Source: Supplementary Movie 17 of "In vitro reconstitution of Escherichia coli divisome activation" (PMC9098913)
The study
The authors put purified E. coli cell division proteins on a glass-supported lipid bilayer and film them by TIRF microscopy. They compare wild-type (WT) FtsA, a membrane anchor for FtsZ filaments, with the hyperactive mutant FtsA R286W. There are no cells.

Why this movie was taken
In this set, the membrane-binding helix of FtsA is replaced by a His6 tag, which holds FtsA on a bilayer containing 1.5% Tris-NTA lipids. The His-tagged cytoplasmic peptide of FtsN (FtsNcyto) is attached to the same bilayer but is not shown in a channel of its own. FtsZ (1.25 µM in the methods) is added to start pattern formation. Left column: FtsA WT-His6; right column: FtsA R286W-His6. Top row: Alexa488-FtsZ (grey); bottom row: the Cy5-labelled FtsA of the same column (green for WT, cyan for R286W). The printed clock runs from 00:00 to 11:04 min; whether zero is the moment of FtsZ addition is not stated. Scale bar 5 µm.

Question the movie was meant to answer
With FtsNcyto on the membrane, how are FtsZ and each FtsA version arranged relative to each other, and how do their patterns behave over time?

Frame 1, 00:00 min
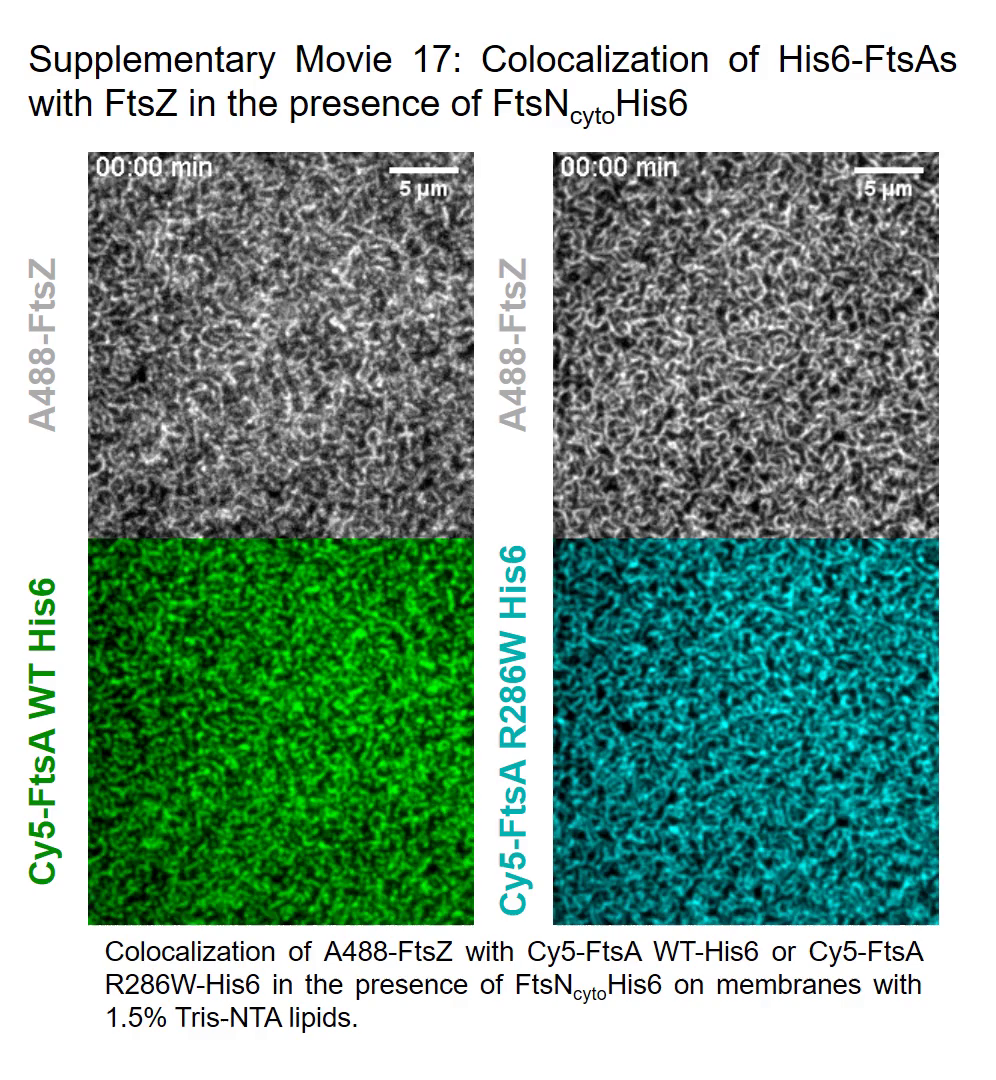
FtsZ, a tubulin-like GTPase, polymerises with GTP into filaments that cannot bind membrane on their own. FtsA, an actin homologue, holds them there by gripping FtsZ's C-terminal tail. In earlier reconstitutions these filaments treadmill at about 50 nm/s (PMC6917738). In electron microscopy, FtsN's cytoplasmic peptide converts FtsA from minirings into double filaments, and R286W, which forms arcs and short filaments on its own, makes the switch more readily (PMC7613929). Here a His6 tag replaces FtsA's own helix, so both versions are held through Tris-NTA lipids. The experiment asks whether, with FtsNcyto present, each FtsA follows the FtsZ pattern and whether that pattern lasts.

Both membranes already carry a dense FtsZ network at clock zero, so recruitment and polymerisation are well under way. FtsZ forms short, curved, interwoven filaments or thin bundles, with a few loops about a micrometre across. Both FtsA versions lie in strands along the same paths, once a fixed offset of about 0.2 µm between channels is allowed for: the patterns correlate at 0.73 for WT and 0.78 for R286W. For WT this is the telling result. In the study's companion movie without FtsNcyto, WT-His6 at this Tris-NTA density forms a nearly even layer beneath FtsZ strands, so the peptide probably lets WT FtsA join them. The FtsZ mesh is hazier on WT, which could be density, focus or noise. A single frame cannot show treadmilling.

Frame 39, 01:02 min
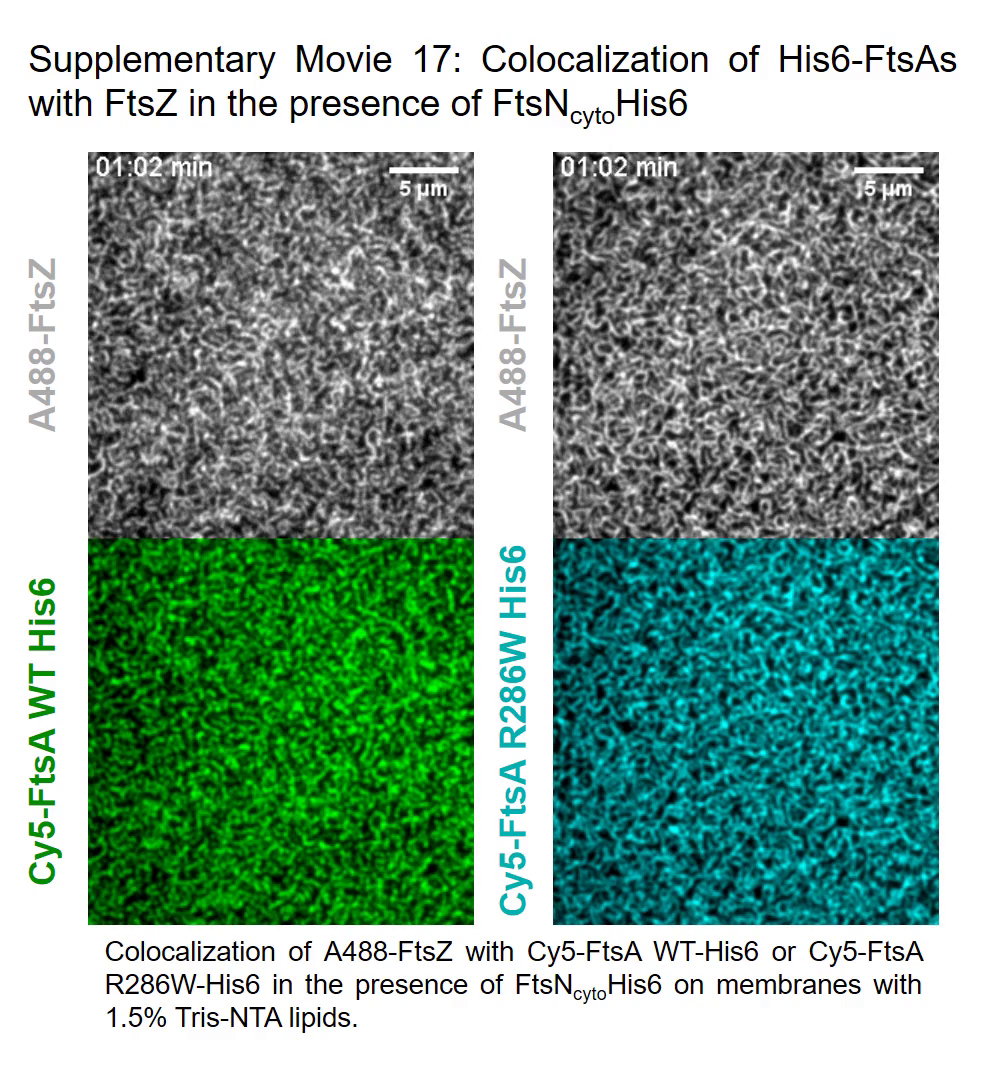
Both FtsZ networks hold their layout over this minute. The mesh of curved strands shows no overall gain, loss or coarsening, and the pattern at 01:02 still correlates with the start at 0.93 on WT FtsA and 0.96 on R286W. On WT, a filament-poor gap, a hooked strand with a compact spot beside it and a loop on a short stem are all present at both times. Strands flicker in brightness for around ten seconds, a little more on WT, but they mostly brighten and dim where they are. Subunit exchange could do this, and so could noise smoothed over several frames.

At the treadmilling speed of earlier reconstitutions, about 50 nm/s, a filament end would cover some 3 µm in a minute. The persistence therefore means either that few ends advance, or that new filaments keep growing along existing paths. Exchange inside a strand would be invisible here.

Both FtsA versions stay in strands beneath FtsZ and change even less. An FtsA–FtsZ network in which each protein keeps the other in place would behave this way.

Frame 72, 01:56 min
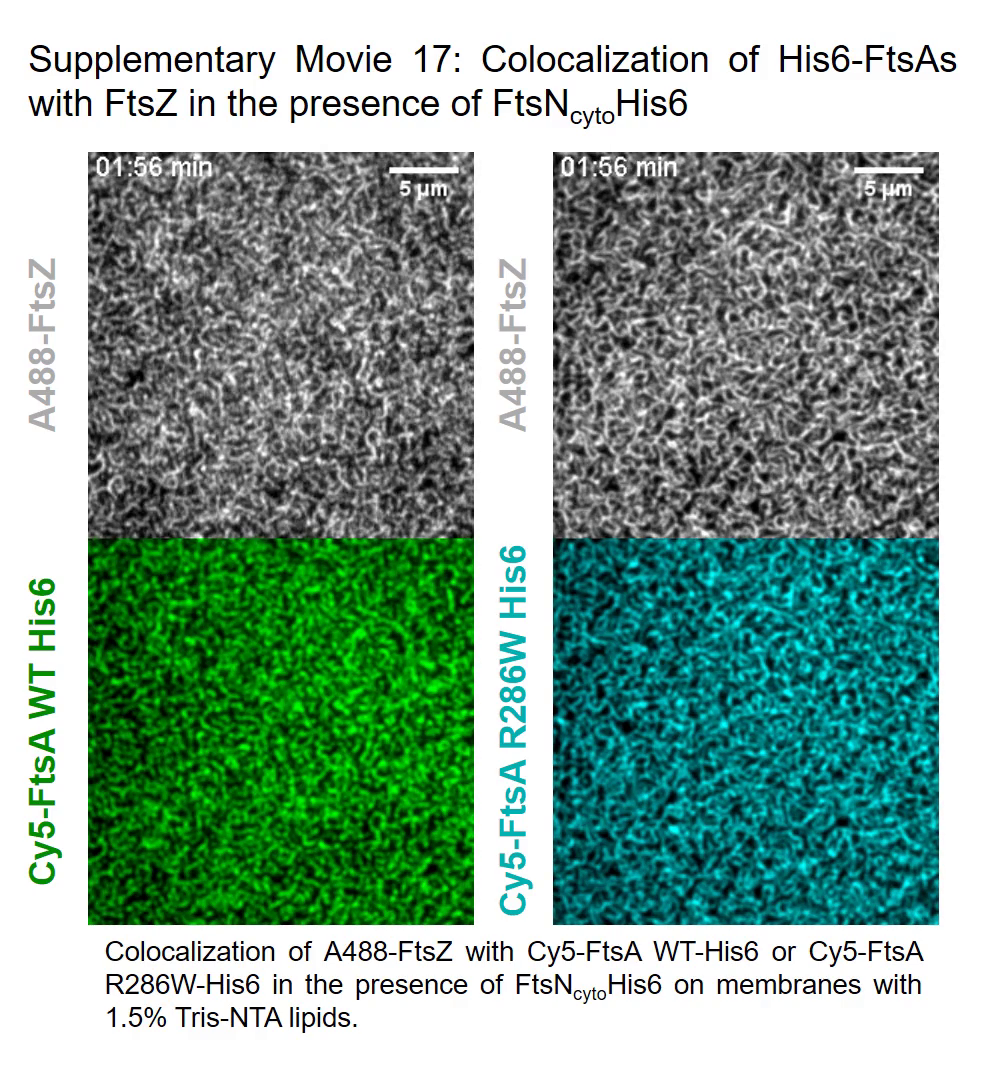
FtsZ keeps its strands on both membranes. WT is slightly less steady than R286W, but the gap between them is small: over this interval the FtsZ pattern correlates with itself at 0.95 on WT and 0.96 on R286W. On WT, strand brightness flickers more, while the filament-poor gap, the hooked strand with its spot and the loop on its stem stay where they were. This is occupancy varying along lasting paths more than strands being replaced. No filament end travels, so treadmilling is not seen.

Both FtsA patterns hold nearly still, and the FtsZ above them follows the same strands. FtsA may therefore act as a lasting track that keeps FtsZ in place, with FtsZ in turn helping to hold FtsA together. FtsN-bound double filaments are a plausible form for such a track, though fluorescence at this resolution cannot show them. The slightly greater flicker on WT could mean faster exchange or simply a noisier, weaker signal.

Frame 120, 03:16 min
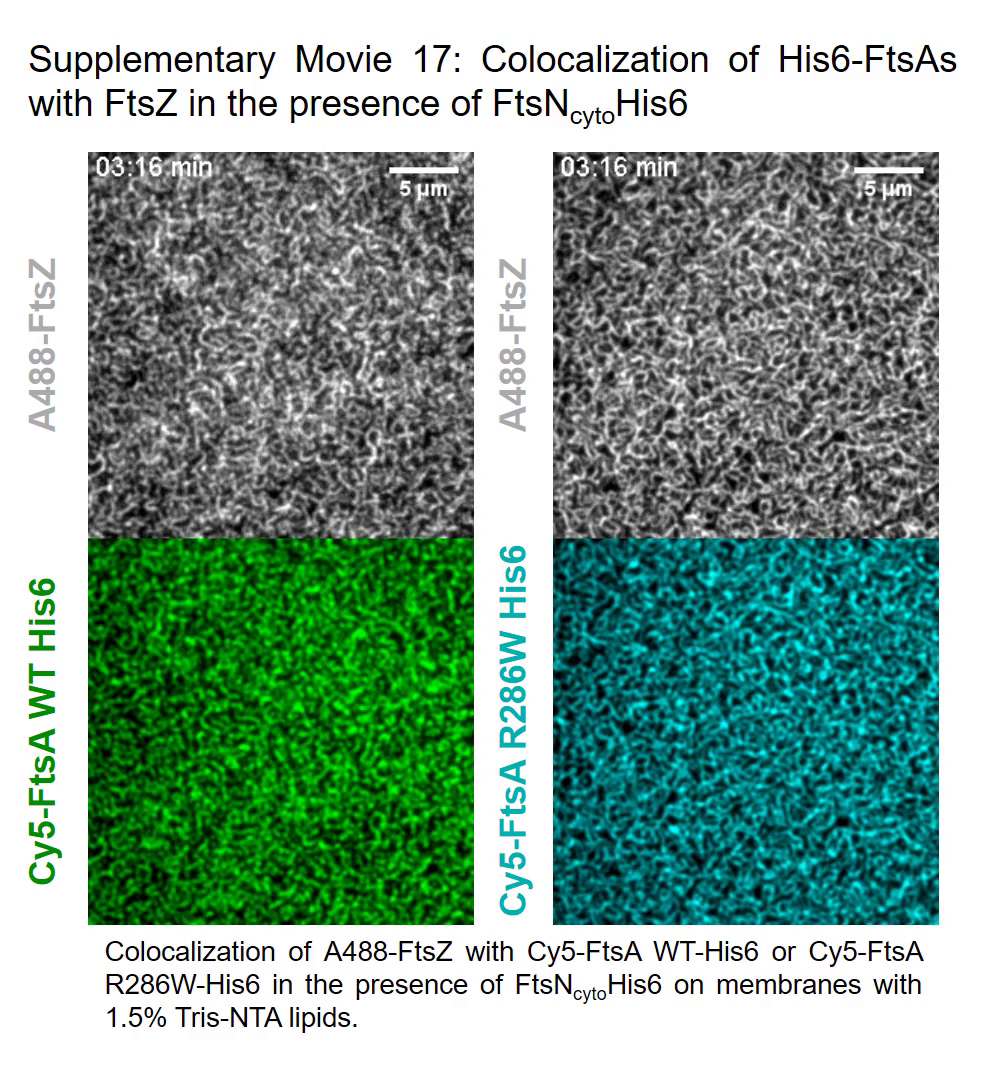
FtsZ makes one clear local change on WT FtsA: between about 02:20 and 03:20 it fills one edge of the filament-poor gap, forming a branched strand there, while the rest of the gap stays open. WT FtsA already had a strand along that path from the start. FtsZ therefore probably grew along, or was captured by, anchors that were waiting for it. Empty FtsA sites bordering an FtsZ-free patch show that FtsA does not need FtsZ directly above it to stay in a strand.

Elsewhere the WT mesh keeps its layout. The hook, its neighbouring spot and the loop on its stem remain, and overall density does not change. Local brightening and fading are superimposed on this stable pattern, with no advancing end to demonstrate treadmilling.

On R286W, FtsZ also keeps its strands and gaps, and both FtsA layers hold their patterns. Still patterns do not mean still molecules, since subunits could exchange within strands unseen.

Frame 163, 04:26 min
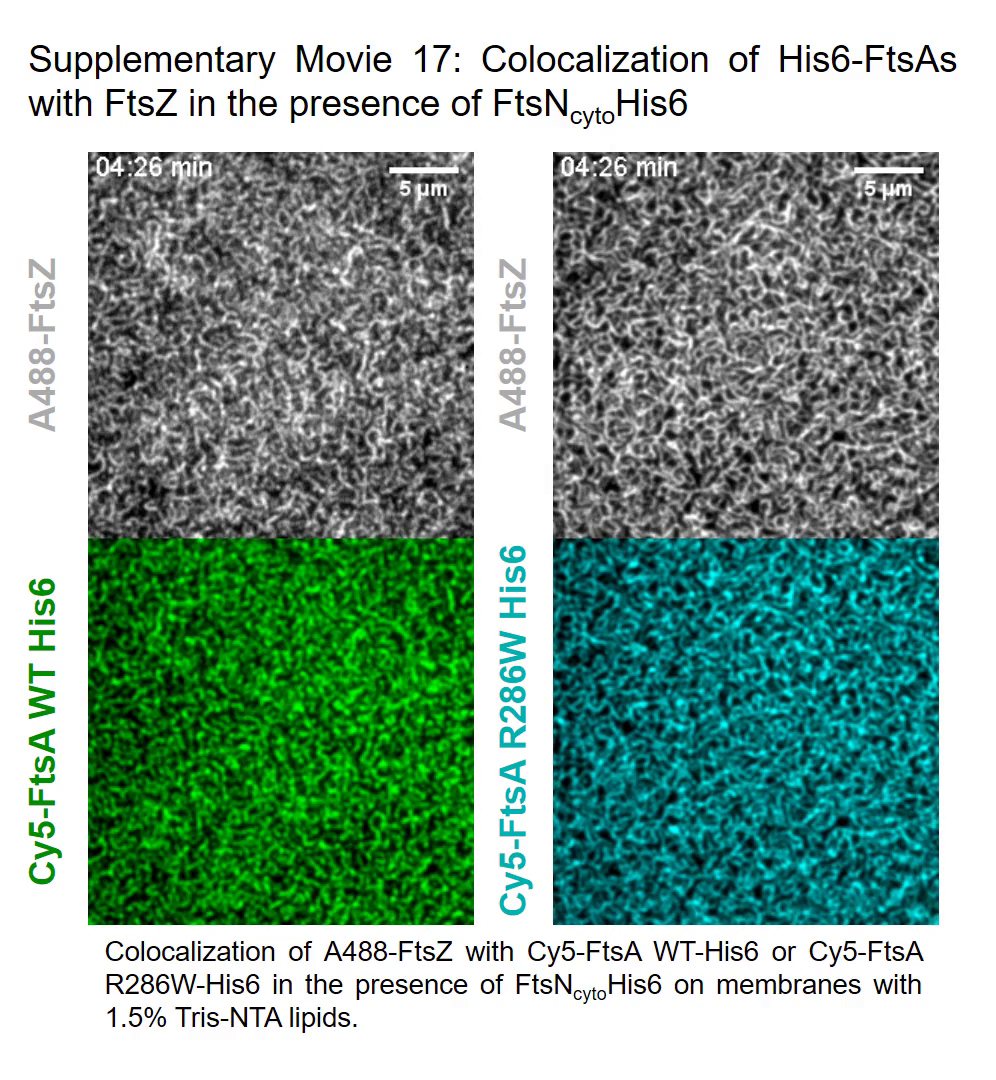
FtsZ on WT FtsA stays on its existing paths. A hooked strand beside a compact FtsZ spot stands out around 03:38–04:26, but it has been in place since the start, and its brightness varies by only a few percent here. WT FtsA lies in the same hook beneath it. The loop on a short stem likewise remains, with FtsA along the same curve. These shapes are therefore features of the joint FtsA–FtsZ network, not new FtsZ assemblies.

In an earlier reconstitution, single FtsZ subunits stayed in membrane filaments for only about 6.6 s (PMC6917738). If turnover is similar here, strands lasting for minutes must be renewed from within or built from several overlapping filaments that are replaced along one track. If FtsNcyto slows turnover, the subunits themselves could be long-lived. The movie cannot separate these. No end advances clearly enough to show treadmilling.

On R286W, FtsZ and FtsA both keep their shared layout, with no sign of network loss or coarsening.

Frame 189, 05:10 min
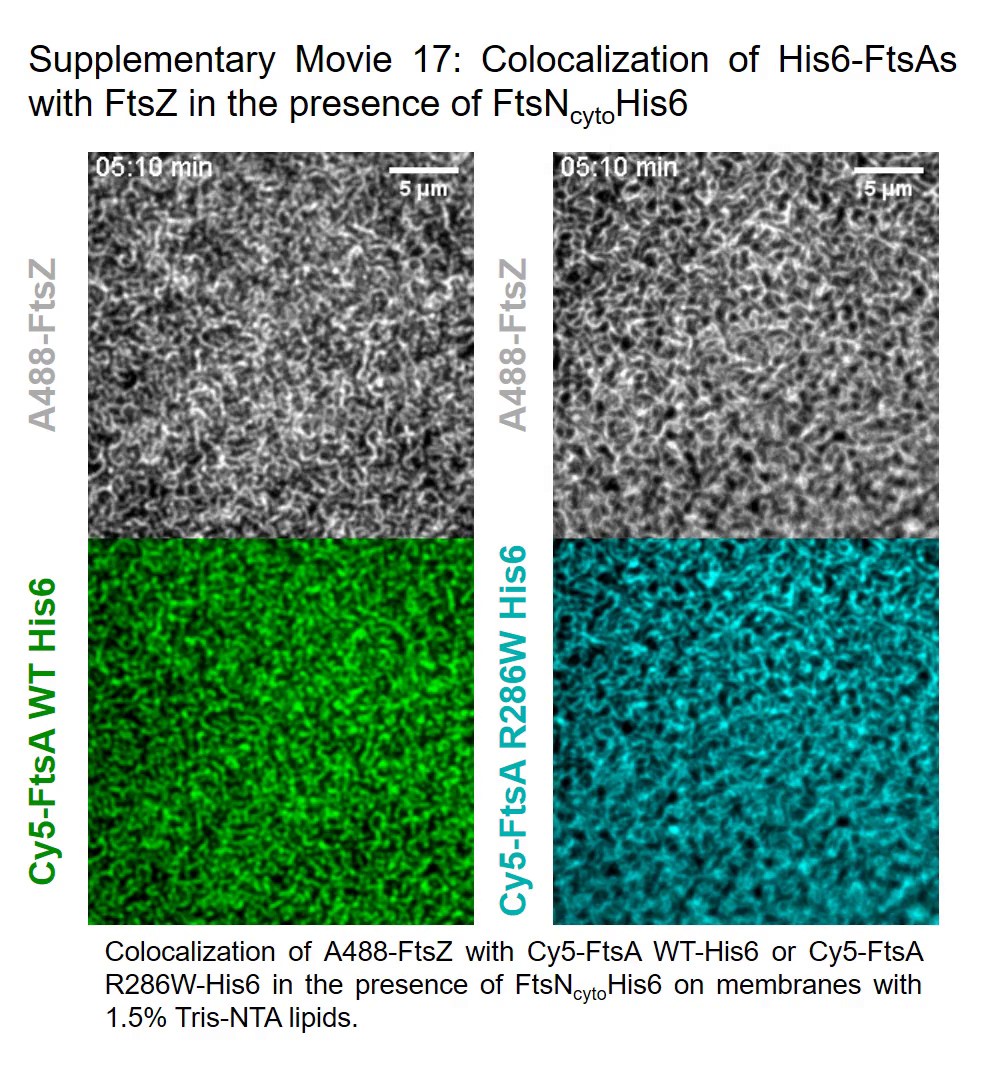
FtsZ on WT FtsA keeps its mesh in place. The hooked strand dims slightly by 05:10, yet its outline and the spot beside it remain, and WT FtsA keeps the same hook below. This is a modest drop in FtsZ along a lasting path, not loss of the strand. Such dimming could be a brief fall in filament number, or only noise. The loop on its stem and the filament-poor gap also persist, and no end travels along a path.

On R286W, FtsZ and FtsA soften together from about 04:30, over one part of the field, while another part stays sharp. By 05:08 local contrast there has fallen by about a tenth for FtsZ and somewhat more for FtsA, but the strands and gaps still match those before. Uneven focus drift explains a simultaneous change in both channels better than filament disassembly does, so the R286W network still appears stable.

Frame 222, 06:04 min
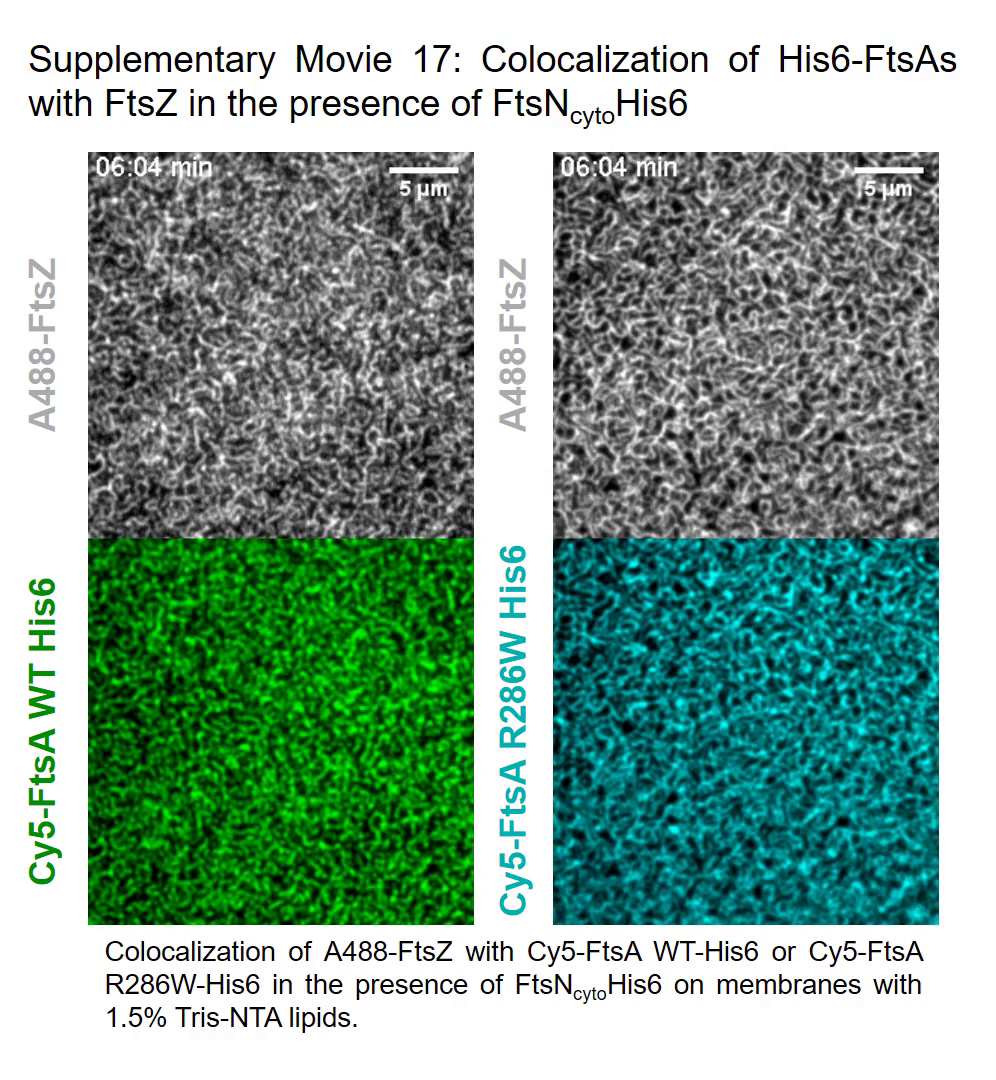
FtsZ on R286W never came apart: its strands sharpen within seconds at about 05:14–05:20, together with R286W FtsA, and the gaps are in the same places. The recovery is partial for FtsA, but the affected area is as unchanged in layout as the part that stayed sharp. This supports focus drift, because a network that had disassembled would be unlikely to regrow along the same paths so quickly.

On WT FtsA, FtsZ builds one short-lived structure within an otherwise steady mesh. A compact spot brightens from about 05:24, reaches twice the field's mean intensity near 05:54 and is still bright at 06:04. It stays in place, whereas a treadmilling filament end should have moved on. It may be a knot of overlapping filaments or a small aggregate that landed. WT FtsA shows no matching rise there, so FtsZ accumulated on anchors already present. The spot beside the hooked strand, by contrast, is steady, and the filament-poor gap keeps its size.

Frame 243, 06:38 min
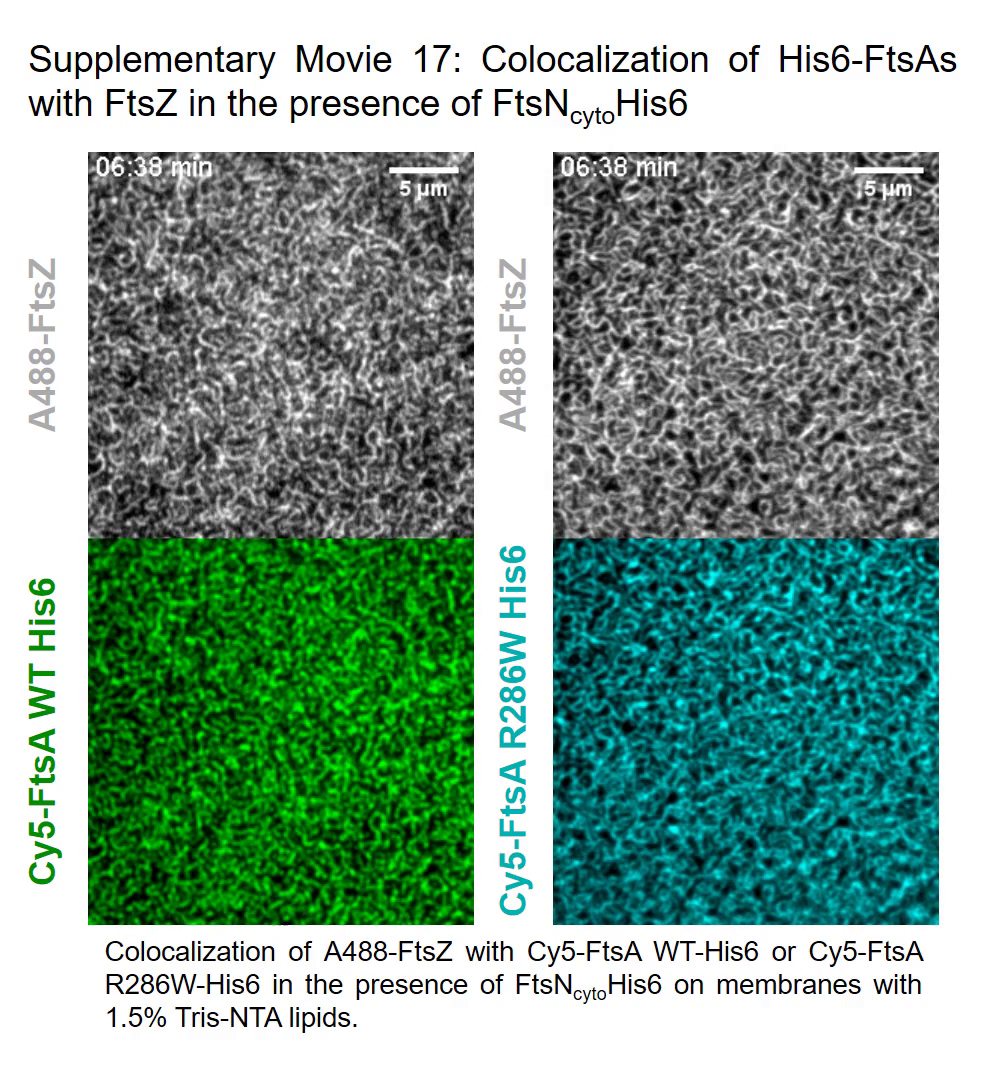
FtsZ's compact spot on WT FtsA is lost again: it fades between about 06:06 and 06:18, after some 40 s well above its surroundings, while the mesh around it stays put. So brief a stay favours a temporary knot of overlapping filaments, although a small aggregate could also have bound and detached. WT FtsA beneath shows no matching fall, so the anchors remain after the extra FtsZ leaves. A smaller, sharper spot beside the hooked strand behaves differently: it keeps about twice the mean intensity throughout, as an aggregate or pinned cluster would.

Other short strands and hooks brighten and dim along paths that do not move. No end can be followed, so treadmilling remains unproven.

On R286W, both proteins keep their strands and main gaps. The two membranes behave alike in layout; WT FtsZ differs mainly in its stronger local fluctuation, which could be real exchange or a noisier signal.

